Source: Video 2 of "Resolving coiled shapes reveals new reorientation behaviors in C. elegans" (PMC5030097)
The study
The authors develop a computer algorithm to follow the body posture of the nematode C. elegans moving on flat agar, including when the body overlaps itself and ordinary centreline-finding fails. For each frame it searches for the posture whose drawn image best matches the recorded worm.

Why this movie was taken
It is an example of tracking output for spontaneous, unstimulated behaviour. It probably comes from the foraging dataset (young L4-stage wild-type N2 worms, off food, on an agar plate in a copper ring), though the caption does not say so. Left: the recorded worm as a cropped binary image (white worm, black background). Right: the worm redrawn by the algorithm from five posture values and an overall orientation, as filled circles along a backbone. There are no fluorescent markers, and head and tail are not labelled. Foraging was filmed at 32 frames per second and reduced to 16 for analysis; the movie's own frame rate, clock and scale are not given. Because images are cropped, position in the panel may not show real travel.

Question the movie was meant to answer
How does the worm's body shape change over the sequence, and how well does the reconstruction match the recorded shape in each frame?

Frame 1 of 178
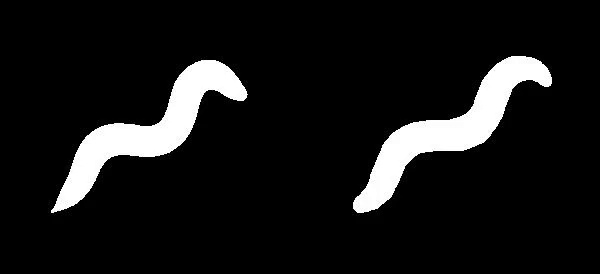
The animal is a single C. elegans, which crawls on its side by passing dorsal-ventral bends along its body. From other work, cholinergic motor neurons contract body-wall muscle on one side while GABAergic neurons relax the opposite side, and stretch feedback helps carry each bend to the next segment. Internal pressure and an elastic cuticle turn these contractions into smooth curves that push against the agar. B-type motor neurons drive forward waves and A-type drive backward ones; off food, worms mix forward runs with reversals and deep turns. The movie asks whether five posture values can capture this repertoire, including moments when the body crosses itself.

Here the worm holds an ordinary crawling posture: three main bends alternate in direction along the body, and no part touches another. The thin, pointed end is probably the tail and the blunter, hooked end the head, where a bend is well developed. One frame cannot show whether the wave is travelling forward or backward.

The reconstruction reproduces the sequence of bends and the mid-body curve well. It is weaker at the extremities, curling the presumed head more tightly than the real worm does and rounding off the fine tail taper, so small head movements should be read from the recorded animal.

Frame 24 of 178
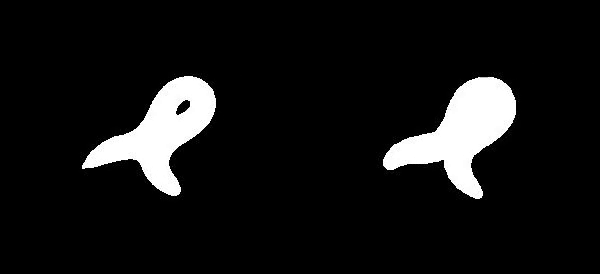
The worm carries out a deep omega-type turn, which in foraging animals is a way to change heading sharply. The blunt end curls steadily tighter on one side until it meets the body and closes a loop. It then slides back along the body and emerges on the same side it came from, now bending the opposite way. The silhouette hides how far the two parts overlap, but the end does not come out on the far side.

Meanwhile the deep bend shifts rearward: the segment ahead of the loop lengthens and the pointed part behind it shortens. This head-to-tail wave indicates forward propulsion and supports the blunt end being the head. In other work, SMD and RIV head motor neurons contribute to such turns, usually ventral; neither neurons nor side can be identified here.

The reconstruction keeps the loop and both free ends in the right order through the overlap, but coils too tightly, losing the central gap the real worm keeps.

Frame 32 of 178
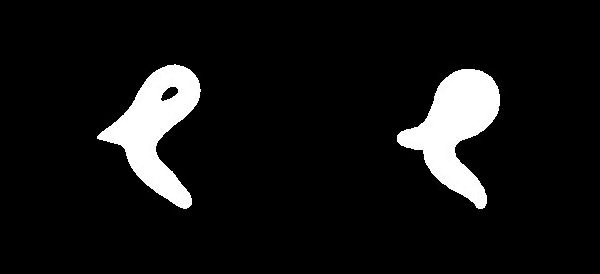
The worm continues forward through its omega turn, and the body is fed around a bend that keeps nearly the same shape. The presumed head segment lengthens steadily while the free tail shrinks to a short point. The loop and its central gap persist throughout, so the bend is moving tailward along the body about as fast as the worm advances, as expected when it slips little on agar. Successive muscle segments probably contract on the inner side as they enter the bend and relax as they leave it.

The opposite bend behind the head has also opened and moved back from the tip, leaving the front straighter. This is probably the start of the next crawling wave as the turn resolves, though the tail has not yet cleared the contact.

The reconstruction follows the exchange of length between head and tail, but still almost entirely fills the loop and draws the pointed tail as a blunt stub.

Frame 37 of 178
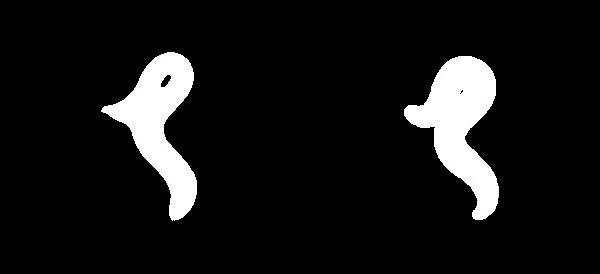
The worm starts its next forward crawling bend while the omega turn is still closing behind it. Over these frames its straight head segment gradually curves toward the same side as the omega bend, with the opposite bend lying between them. The alternating crawling wave is therefore re-forming from the front, which supports the blunt end being the head. Head and neck muscles on that side are probably contracting now, and the muscles behind should follow as the bend travels tailward.

The head segment keeps lengthening beyond the contact while the loop shrinks and its central gap narrows. The loop is thus being used up as the body feeds through it, rather than simply keeping its shape as before. The tail still touches the body, so the turn is unfinished.

The reconstruction reproduces the new head bend but had already hooked the tip while the real head was still straight, so its onset should be read from the recorded worm. It now recovers a speck of the gap, though its tail remains too blunt.

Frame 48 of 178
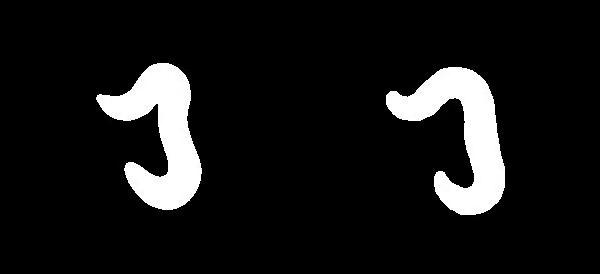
The worm finishes its omega turn: the two limbs of the bend come apart and the tail is free of the body. The limbs first press together until the central gap can no longer be seen. The gap then reopens inside the bend while contact persists near the tail, and the last contact breaks just before the current frame. So the loop, after shortening as the body fed through it, ends by opening. Muscle on the inner side of the bend is probably relaxing, with the elastic cuticle helping to straighten it.

Meanwhile the new head bend deepens into a hook, and its peak now lies behind the tip, as expected of a wave passing back from the head. It is on the same side as the omega bend, with only a shallow opposite bend between them, so it could be a strong crawling bend or the start of another turn.

The reconstruction gets this order of bends right, but separates the limbs about five frames early and opens the bend too widely, which makes this its poorest match so far.

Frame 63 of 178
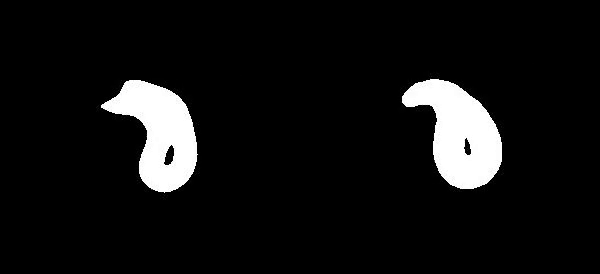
The worm turns its new head bend into a second deep turn, to the same side as the first, which settles the question left open in the last note. The head swings quickly onto the body and closes a loop, then advances more slowly against or across it, while the gap stays open but shrinks. Head and neck muscles on the inner side are probably still contracting strongly. The old omega bend broadens and the tail straightens, consistent with relaxation there.

Late in the interval a blunt bump appears on the outer edge beside the tail and persists. This is probably the head tip emerging after crossing the rear body, unlike the first turn, when it came out on the side it entered. A kink in the tail is possible, and the silhouette cannot show which part lies on top.

The reconstruction closes the loop slightly late, then follows it well, but it lacks the bump and hooks the tail, so the head's hidden path is least certain now.

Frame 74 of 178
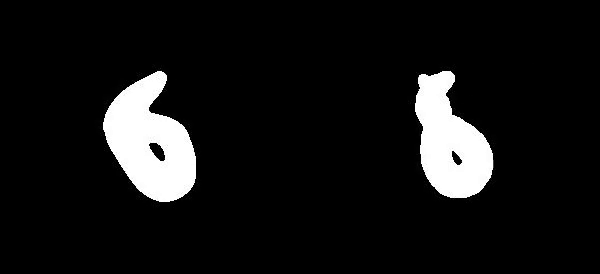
The worm pushes its head clear on the far side of its rear body, so this turn is a true crossing (a loop of the delta type). The bump beside the tail lengthens quickly into a blunt segment while the pointed tail stays separate, which supports the head reading and makes a tail kink unlikely. Forward propulsion then seems to draw the tail back across the crossing: its point shortens and vanishes at the head segment. At the start about a quarter of the body's outline was hidden by overlap, but almost none is hidden now. The crossing is therefore probably nearly or fully undone, with the tail lying alongside the front segment and the loop closed by contact.

The emerged head also curves over quickly, again toward the side of the loop. Head and neck muscles on that side probably contract again, carrying the worm on around its heading change instead of into an opposite bend. The loop's gap first narrows, then lengthens, and is now shorter and wider, as the bend passes through new body segments.

The reconstruction gains both ends but fills the gap for most of the interval and keeps the tail too long. Its remaining stub beside the head has no counterpart, so the hidden tail's position is uncertain.

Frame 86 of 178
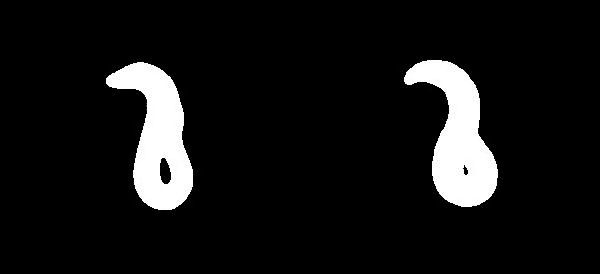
The worm stops adding bends to the loop side and starts alternating again. The head first straightens, then swings to the side opposite the loop and deepens into a hook. The same-side curve of the last note was therefore only a prelude to this opposite bend. The hook's peak moves back from the tip while the exposed front lengthens, so the bend is travelling tailward and propulsion is forward, again supporting the head reading. Head and neck muscles on the new inner side are probably contracting, while those on the loop side relax.

Behind the head, the loop stays closed but changes from rounded to a narrow hairpin as its gap lengthens and its limbs become more parallel. As the limbs close together, about an eighth of the body's outline becomes hidden again, so the tail probably now lies over or under the front segment. No tail tip is visible, so its exact position is unknown.

The reconstruction loses its spurious stub and follows the head swing well, but draws the hook too rounded and late on shrinks the gap to a speck.

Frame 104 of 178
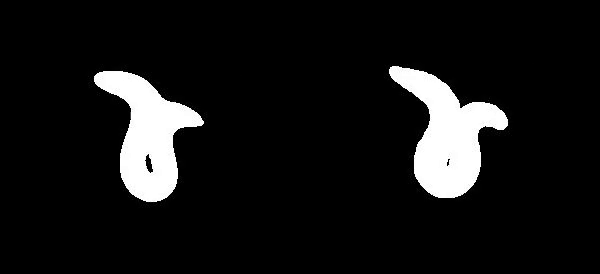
The worm first keeps crawling forward, then appears to reverse and back through its unfinished turn. Early on, the front segment lengthens and the loop shrinks while the tail point shows beside the front segment. The head straightens out of its hook and bends back toward the loop side, continuing the alternating wave. The exchange then flips: within about eight frames the exposed front loses half its length, the new tip bend disappears, the tail lengthens to a clear point and the loop grows longer again. Simple opening of the turn could expose the tail but would not explain the shrinking front. In other work, AVA interneurons and A-type motor neurons drive such reversals, so control has probably passed to them from the forward circuit.

The tail reappears beside its own loop limb, on the opposite side of the front segment from where it vanished, so the crossing is undone. About a tenth of the body's outline is still hidden, so the limbs overlap rather than merely touch.

The reconstruction captures the switch, but underbends the head tip, fills the gap for most of the interval and draws a thick, overcurled tail.

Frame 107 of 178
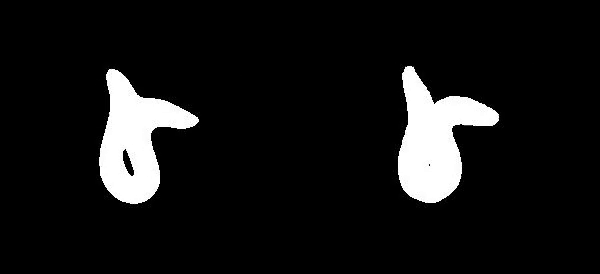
The worm keeps backing through its unfinished turn, which strengthens the reversal reading. The front segment shortens frame by frame while the tail lengthens by a similar amount. The loop stays closed at nearly the same size, and its gap becomes nearly half as long again, so the turn is not simply unfolding. Body is being fed around the bend in the opposite direction to the first turn, so the bend moves toward the head as the animal withdraws.

The curve in the front segment is lost in the same way: the exposed head swings around and straightens as more of it is drawn back. Behind the loop, the tail bends the opposite way, and its end is now straighter. A-type motor neurons are probably driving this tail-to-head wave, though no neurons are visible.

The reconstruction follows the length exchange and head swing, but keeps the tail too blunt and nearly closes the gap, opposite to the real worm.

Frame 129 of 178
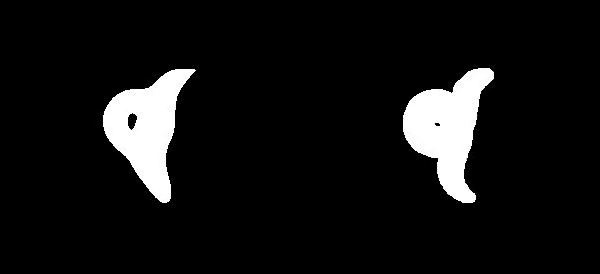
The worm ends its reversal and goes into another deep turn, driving its head across its body again. The head segment first disappears against the base of the tail while the tail segment lengthens and its tip bends up, so backing continues briefly. The head then curls toward the loop side, and the loop's long slit quickly becomes a small oval. A bump forms on the outer edge of the bend and grows into a blunt head segment, while the tail shortens to a point. This exchange shows that propulsion is forward again, and it supports the head reading.

In other work, deep turns mostly follow long reversals, while short ones usually end in shallow head bends (PMC3614513). This backing was brief and the loop never opened, so the turning program was perhaps never fully switched off. Head and neck muscles on the inner side are probably contracting strongly.

The reconstruction places the hidden head well and captures its emergence, but hooks the head too sharply, rounds the loop, nearly fills the gap and blunts the tail.

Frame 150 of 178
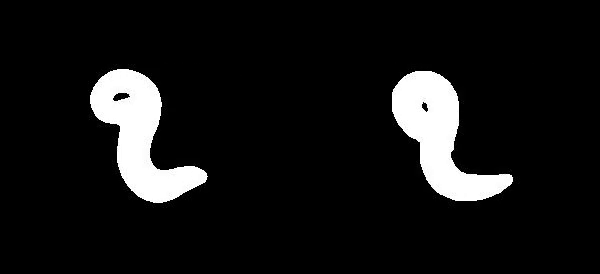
The worm carries itself forward through this crossing turn and begins alternating bends again from the head, repeating the order seen after the earlier crossing. The exposed head first lengthens and curls toward the loop side until it touches the loop's outer edge. It then swings back quickly, straightens and hooks to the opposite side. Head and neck muscles on the new inner side are probably contracting while those on the loop side relax. The hook's peak then moves back from the tip as the front keeps lengthening, so the bend is travelling tailward.

Propulsion meanwhile seems to draw the tail back across the crossing: its point shortens to a corner on the outer edge and then disappears. The loop becomes smaller but stays closed. The hidden part of the body falls from about a fifth to about a tenth, so the crossing is probably coming undone, though no tail tip shows where the tail lies.

The reconstruction lags during the first curl, then follows the opposite swing well. It briefly draws a tail stub with no counterpart, and its gap is now smaller and turned differently from the real one.

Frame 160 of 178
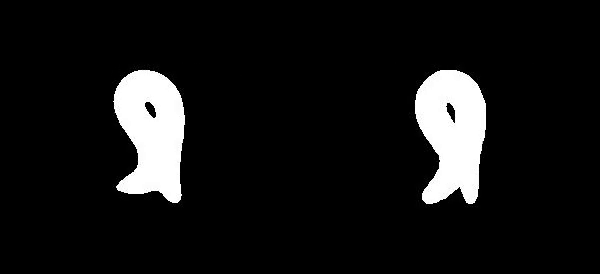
The worm crawls forward briefly, then appears to reverse out of this turn, repeating the switch that followed the earlier crossing. At first its front segment lengthens and the hook behind the head opens as its bend moves back, while the loop's gap stretches into a crescent. The exchange then flips within a few frames: the front shortens to a stub and loses its bend, while a tail point appears beside it and grows quickly. The loop stays closed and its limbs lengthen, so the body is probably feeding tailward around the bend rather than the turn simply unfolding. Control has probably passed again to AVA and A-type motor neurons.

The tail emerges on the side of its own loop limb, so the crossing is probably undone, and its tip flicks outward, perhaps starting the backward wave.

The reconstruction nearly closes the gap during the forward phase, then captures the reversal and gap well. Its tail remains too blunt, and it separates the two ends too deeply.

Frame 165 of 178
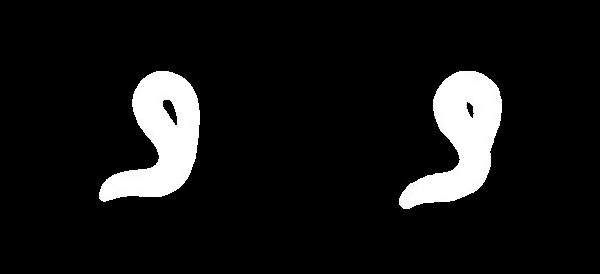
The worm keeps backing through its turn, following the same path as after the first crossing. The head stub is withdrawn against the base of the tail and disappears within about two frames, while the tail segment goes on lengthening. The loop stays closed and its gap stretches into a teardrop, so body is still being fed around the bend rather than the turn opening.

The tail bends opposite to the loop where it leaves the contact, and its tip then hooks back the other way. This alternation, newest at the tip, supports a backward wave starting at the tail, probably driven by A-type motor neurons. The contact region is hardly wider than one body width, so the hidden head probably lies partly over or under the rear body.

The reconstruction captures the stub's loss and the tail's lengthening, but shrinks the gap, thickens the tail and leaves a slight notch at the contact that the real outline lacks.

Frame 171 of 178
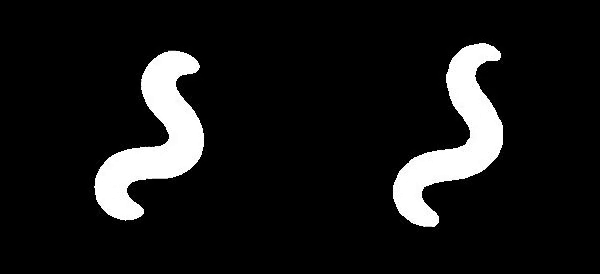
The worm backs fully out of its turn and regains an ordinary crawling posture with three alternating bends and no self-contact. The loop stays closed at first, its gap little changed, while a step on its outer edge shows the hidden head tip sliding off the rear body. Contact then breaks and the loop becomes a hook, which shortens and opens within a few frames. The head is thus drawn around the bend before the bend itself opens, perhaps with inner-side muscle relaxing.

Meanwhile the tail hook deepens and its peak moves away from the tip as the rear lengthens. This tail-to-head wave strengthens the reversal reading and the probable role of A-type motor neurons. Unlike the first reversal, this one has not ended in another deep turn so far. The freed head looks nearly as tapered as the tail, so its identity rests mainly on continuity.

The reconstruction anticipates the step and all but frees the head about one frame early, then opens the head hook too widely and underbends the tail.

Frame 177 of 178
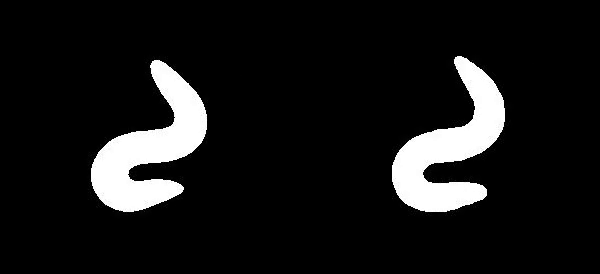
The worm carries on its reversal as a free-bodied backward wave, without returning to a deep turn before the movie all but ends. The head hook shortens frame by frame and is gone within about four frames, as the mid-body bend moves up toward the head. The tail limb meanwhile lengthens steadily, so the rear bend's peak lies ever farther from the pointed tip. Three bends have become two, and the tip's upper edge begins to arch, perhaps starting the next alternating bend.

A-type motor neurons are probably still passing contraction forward from the tail. If the ends were swapped, this would be forward crawling into a new deep bend, but continuity and the sharper point on the trailing limb favour reversal.

The rear bend is now tight, with nearly parallel limbs that do not touch. The reconstruction straightens the head hook slightly early and underbends the tail at first, then matches both bends well; its tail stays too blunt.

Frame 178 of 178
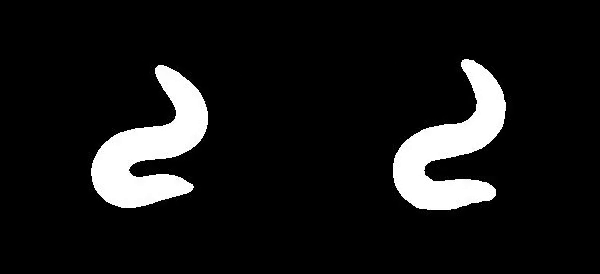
The worm is still backing when the movie ends, with the wave moving toward the head by about one more step. The tail limb lengthens beyond the rear bend, while the mid-body bend peaks closer to the head end and leaves a shorter front segment. This matched exchange again favours reversal, with A-type motor neurons probably still driving it, although one frame interval adds little on its own.

The arch near the tail is now clearer and the fine tip points slightly away from the neighbouring limb. This supports the earlier suggestion that the next alternating bend is starting at the tail. Muscle on the new inner side there is probably beginning to contract. The rear bend stays tight without contact, so the movie does not show how this reversal ends.

The reconstruction keeps the bends in the right order and follows the tail's lengthening, but holds the rear limbs too far apart and ends the tail in a blunt stub.

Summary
C. elegans crawls on its side by passing alternating muscle bends along its body. In other work, B-type motor neurons drive forward waves and A-type drive backward ones; no neurons are visible here. The worm starts in an ordinary three-bend posture (frame 1). It makes an omega turn, feeding its body forward around a deep bend until the limbs separate (by frame 48). It bends again to the same side and pushes its head across its rear body (by frame 74), then swings the head to the opposite side (by frame 86). From about frame 97 it appears to be backing through the still-closed loop. It then moves forward into another crossing (by frame 129), bends oppositely again (by frame 150) and reverses once more (from about frame 153). This time it frees itself (by frame 171) and is still backing at frame 178. Travel directions rest on a probable head identity. At 16 frames per second the sequence would last about 11 seconds, but the movie's rate is not given.

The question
The worm goes from a crawling wave through an omega turn, two crossings and two reversals, and back to an open posture. The reconstruction keeps the bends in order throughout and usually the two ends as well. Once aligned, the drawn and recorded silhouettes share on average 85% of their combined area. The match is not best in open postures: it reaches about 90% in several coiled stretches (around frames 11–23, 80–83, 118–122 and 142), where compact shapes also overlap more easily. It is lowest, about 65%, near frame 46, where the limbs are separated too early, and about 75% near frames 48, 65, 74 and 170. The tail is blunt, the head tip is often misbent, the loop's gap is often shrunken or lost, and contacts sometimes change a few frames early or late. Spurious tail stubs appear near frames 74 and 147. The movie answers the question clearly for overall shape, but only partly for hidden segments, whose true path the silhouette cannot show.

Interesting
1. The omega turn and the first crossing bend to the same side, and the second crossing reuses that loop. In other work, omega turns are mainly ventral (PMC3614513) and crossing turns are reported as mainly dorsal, so this could be an exception. The shared side is fairly certain; which side it is remains unknown. A ventral marker such as the vulva in adults, plus many tracked turns, would test it.

2. Both crossings are followed by an apparent reversal through the closed loop, whereas the uncrossed omega opens. The tail seems to slip out of each crossing before the reversal starts. Self-contact might trigger backing through touch neurons, but in other work turning suppresses touch-evoked reversals, while direct AVA activation still makes worms abort turns and reverse (PMC10617738). It could also be chance; two events make confidence low. Touch-defective mec-4 worms and AVA calcium imaging would test it, though other touch neurons may contribute.

3. After each crossing the head curls toward the loop, then hooks oppositely before reversing. This could be a fixed motor sequence or simply the resumed crawling wave. The repeat is clear, the meaning uncertain. Imaging or ablating SMD and RIV neurons could separate these.

